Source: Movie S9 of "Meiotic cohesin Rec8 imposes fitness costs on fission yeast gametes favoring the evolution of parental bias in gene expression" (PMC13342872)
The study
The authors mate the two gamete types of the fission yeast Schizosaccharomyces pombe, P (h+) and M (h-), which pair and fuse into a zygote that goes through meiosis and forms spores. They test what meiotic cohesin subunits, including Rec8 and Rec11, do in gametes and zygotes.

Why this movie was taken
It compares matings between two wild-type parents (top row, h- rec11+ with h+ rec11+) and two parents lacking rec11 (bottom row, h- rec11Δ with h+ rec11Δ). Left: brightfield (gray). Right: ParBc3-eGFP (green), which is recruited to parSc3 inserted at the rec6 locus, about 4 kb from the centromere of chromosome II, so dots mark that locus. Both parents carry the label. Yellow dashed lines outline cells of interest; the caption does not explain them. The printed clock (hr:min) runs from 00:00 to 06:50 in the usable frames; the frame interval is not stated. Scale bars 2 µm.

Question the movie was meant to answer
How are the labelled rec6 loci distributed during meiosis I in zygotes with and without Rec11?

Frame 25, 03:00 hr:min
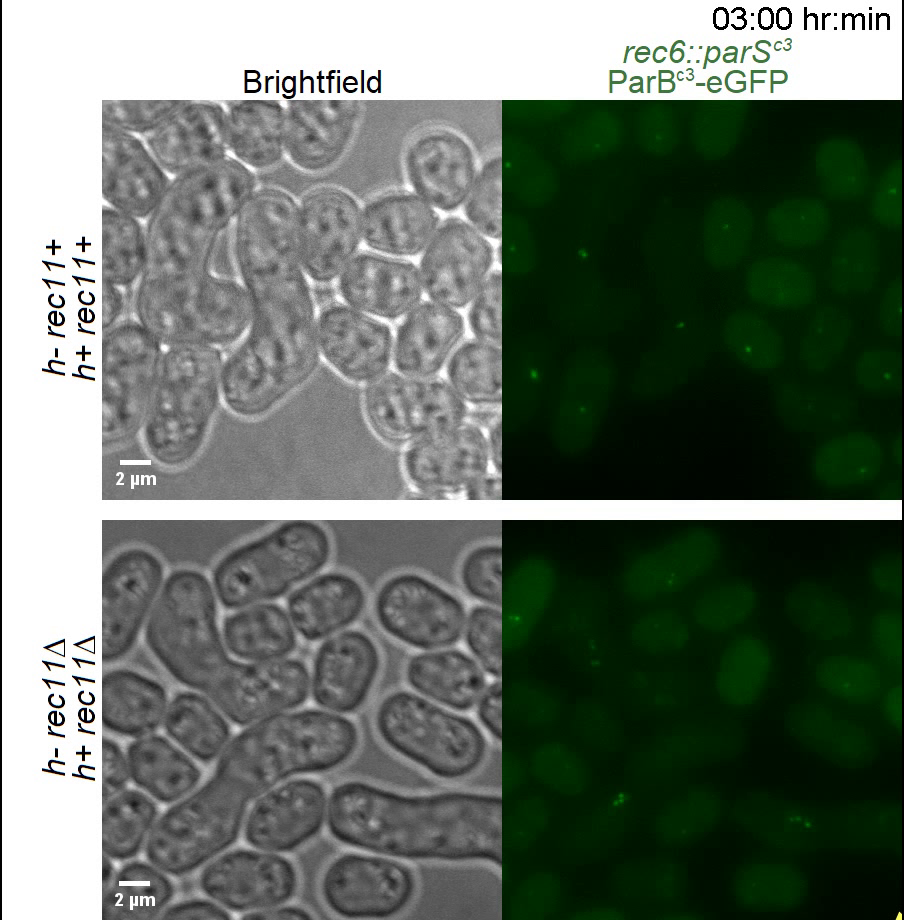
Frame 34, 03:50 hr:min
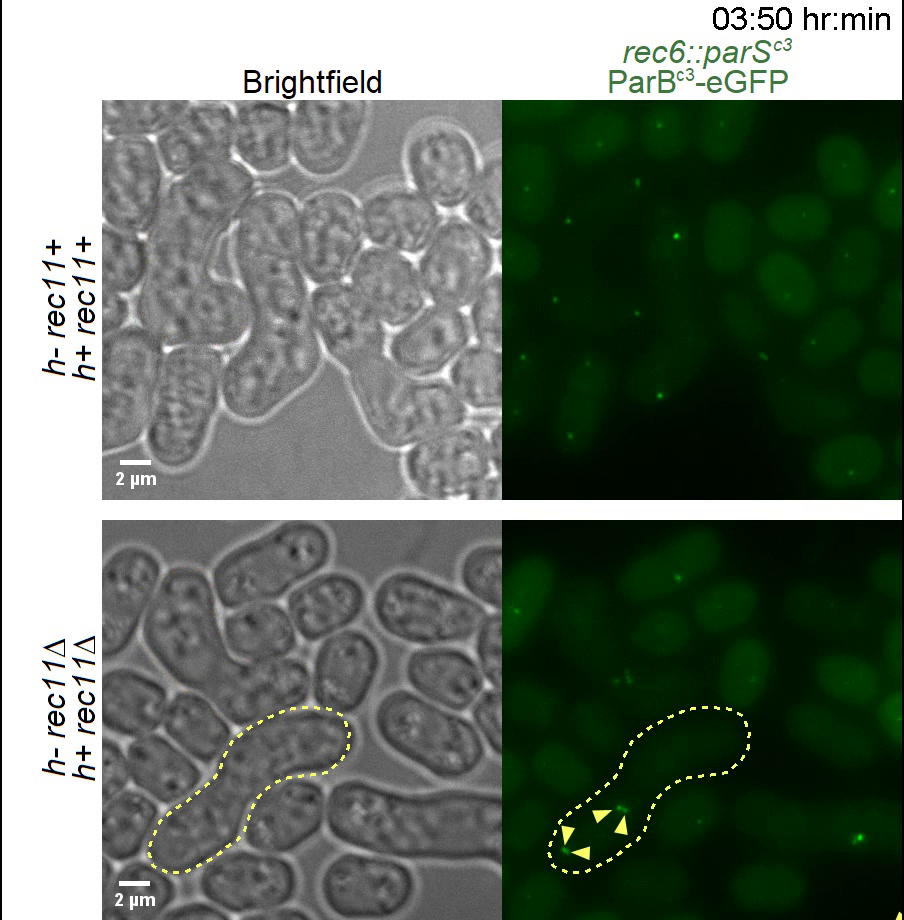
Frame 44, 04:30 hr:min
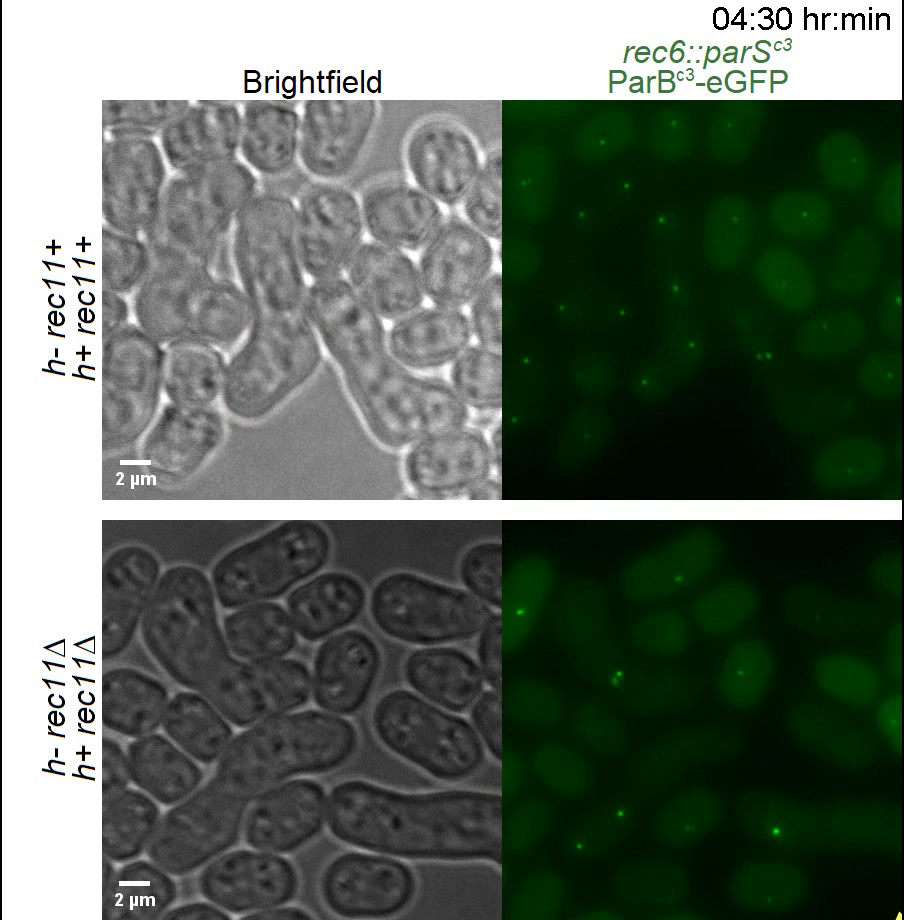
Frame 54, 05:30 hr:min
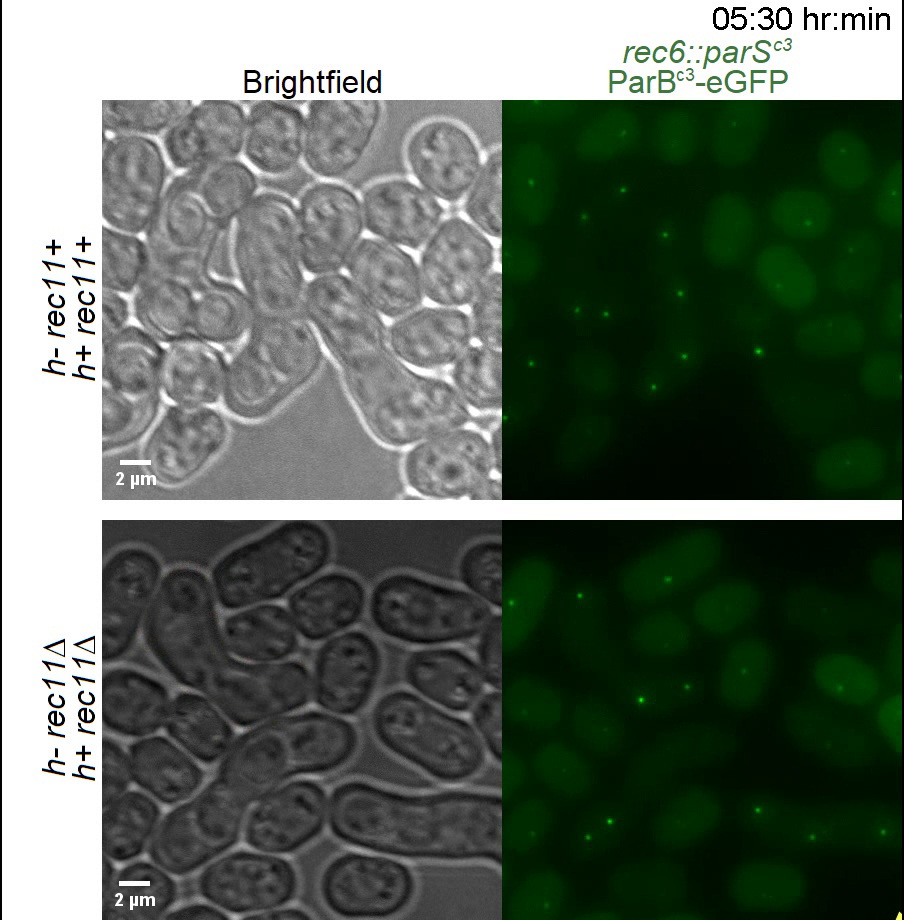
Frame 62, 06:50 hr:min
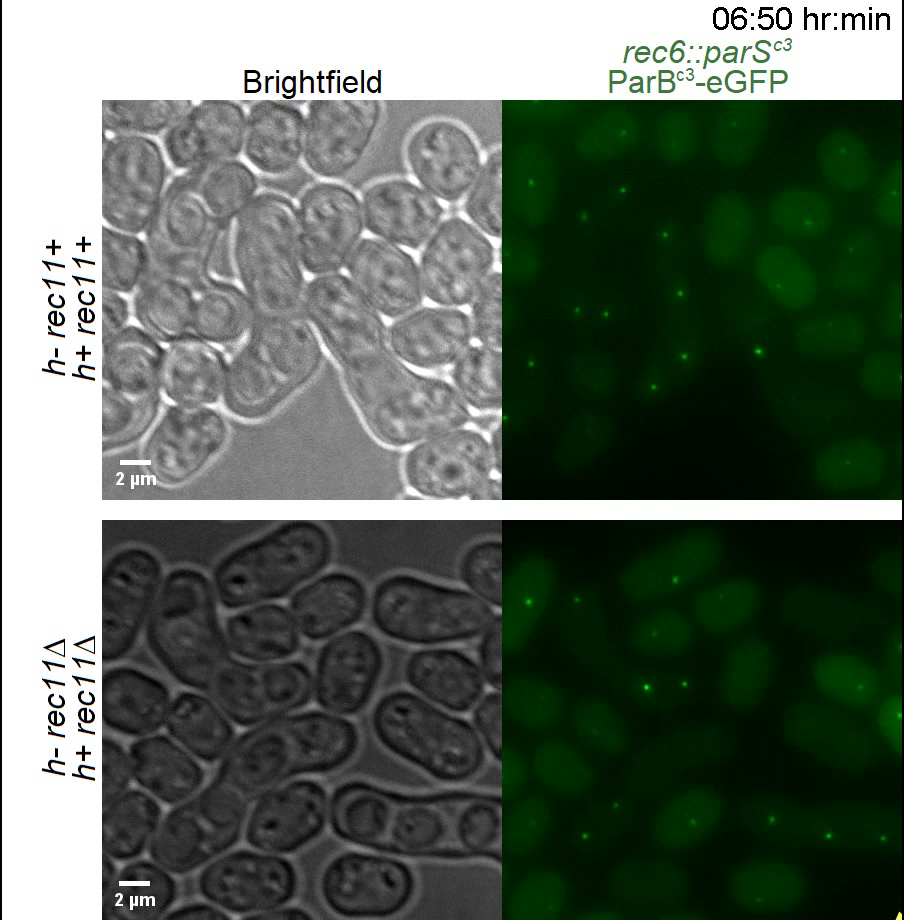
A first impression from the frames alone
All visible rec6 loci move into one half as a unit and divide only once more: candidate 4:0 nondisjunction. Frames: between 03:10 and 03:20 the whole cluster shifts about 4 µm into one half; four marks sit together at 03:30, become two groups of two in the same half by 03:40-03:50, and no further split is seen through 06:50. Wild-type loci first part by about 10 µm and divide again within about 30 min. Inference: both homologs, sisters together, went to one pole at meiosis I, and the later 5 µm split is meiosis II. Together with the 3:1 zygote this gives two different segregation errors in one cross, which a single simple defect does not obviously explain. An off-centre 2:2 meiosis I or a late horsetail movement remains possible.

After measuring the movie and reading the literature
Both chromosome pairs go to one side
In one yeast zygote lacking the cohesin Rec11, all visible labelled copies of chromosome II go to the same side at what is most likely the first meiotic division, and only two of its four spores end up with the label, an error the authors themselves report.

The first point is what could not be tested. No spindle, pole-body or chromatin marker was imaged, so the two meiotic divisions cannot be dated directly, and nothing here tests the cause. The claim concerns one cell: 1 of 3 rec11Δ zygotes followed in this movie, against 0 of 2 outlined wild-type zygotes.

In that cell the observation holds. The labelled loci stayed between 0.34 and 0.72 of the zygote's length in frames 4-26, then moved 4.5 µm together to 0.14 at 03:20. At 03:40 they parted once, by 5.9 µm, within the same half, and no further far split followed to 06:50. The other half, rim included, stayed at 3-4 units while the dots mostly read 60-121; the same region had given 20-55 when early loci lay there, so the measurement can find loci. Wild-type pairs in the top row parted to opposite halves and divided again within about 10-40 minutes.

The interpretation is supported mainly by the spores. Brightfield shows four from about frame 46; two carry dots and two do not. A nucleus without the label therefore most likely existed and divided. Meiosis I nondisjunction followed by meiosis II predicts this; horsetail movement followed by an off-centre normal division predicts label in all four spores. Two measurements did not help. I never resolved four loci at once, only three peaks, so the count leans on elongated dots and the authors' four arrowheads. Brightness did not separate one copy from two.

The finding is already the authors' own. The movie's title says zygotes lacking Rec11 fail to segregate homologues, and its caption says four loci co-segregate, with rec8 written where rec11 must be meant. SI Figure S5B shows such a zygote with dots in two of four outlined spores. Rotated frames 28 and 31 match its layout, so it is probably this cell and not an independent repeat. S5C plots about 17% nondisjunction in 100 rec11Δ zygotes, and the Methods score it the same way. Main Figure 2 shows rec11Δ only as sister-locus distances. Movies S7 and S8 cannot test 4:0, since S7 marks another locus and S8 has green from one parent. Reduced DNA breaks in rec11Δ (PMC4439085) make a crossover shortage plausible, but it is untested here.

What remains is the marked 3:1 zygote, one cell, without a class in S5C.

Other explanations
(a) Horsetail movement at 03:20 and off-centre 2:2 meiosis I at 03:40: predicts label in all four spores. Seen instead: label in two of four, and a first visit to the lower end (0.14, never below 0.34 in frames 4-26). Frames are 10 min apart, so unseen earlier visits remain possible. About 4%. (b) Loci in the upper half out of focus or undetected: upper half at 3-4 units throughout, with a working positive control in the same region; the focal depth is unknown. About 2%. (c) Display or encoding artefact: the shift falls between two distinct frames. Under 1%.

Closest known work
PMC13342872 (source, opened): same cross, locus, event and frequency; nothing is left as new. Outside it, PMC8061696 (opened, passages) is nearest: it scores cen2 homologue nondisjunction and sister segregation at meiosis I in fission yeast with and without chiasmata; other mutants (rec12Δ, dam1Δ). PMC4909299 (opened, passages): cen2-GFP missegregation at meiosis I in dbl2Δ, there suppressed by rec12Δ, so another cause. PMC4439085 (opened, passages): few DNA breaks in rec11Δ, no live segregation in the passages read. PMC6823302 (opened, passages): spore-colour assay of nondisjunction. PMC3053323: could not be opened.

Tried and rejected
Dot brightness as a copy counter: inconclusive, lower dots about 1,200-3,100 units, presumed single dots in other rec11Δ zygotes about 800-2,600. Resolving four loci at once: failed, 3 peaks. Repeat in S8 and S7: labels do not allow it. Third rec11Δ zygote: three final dots, but it runs to the edge of the field; not scored. Off-centre 2:2 division: rejected on the blank spores.

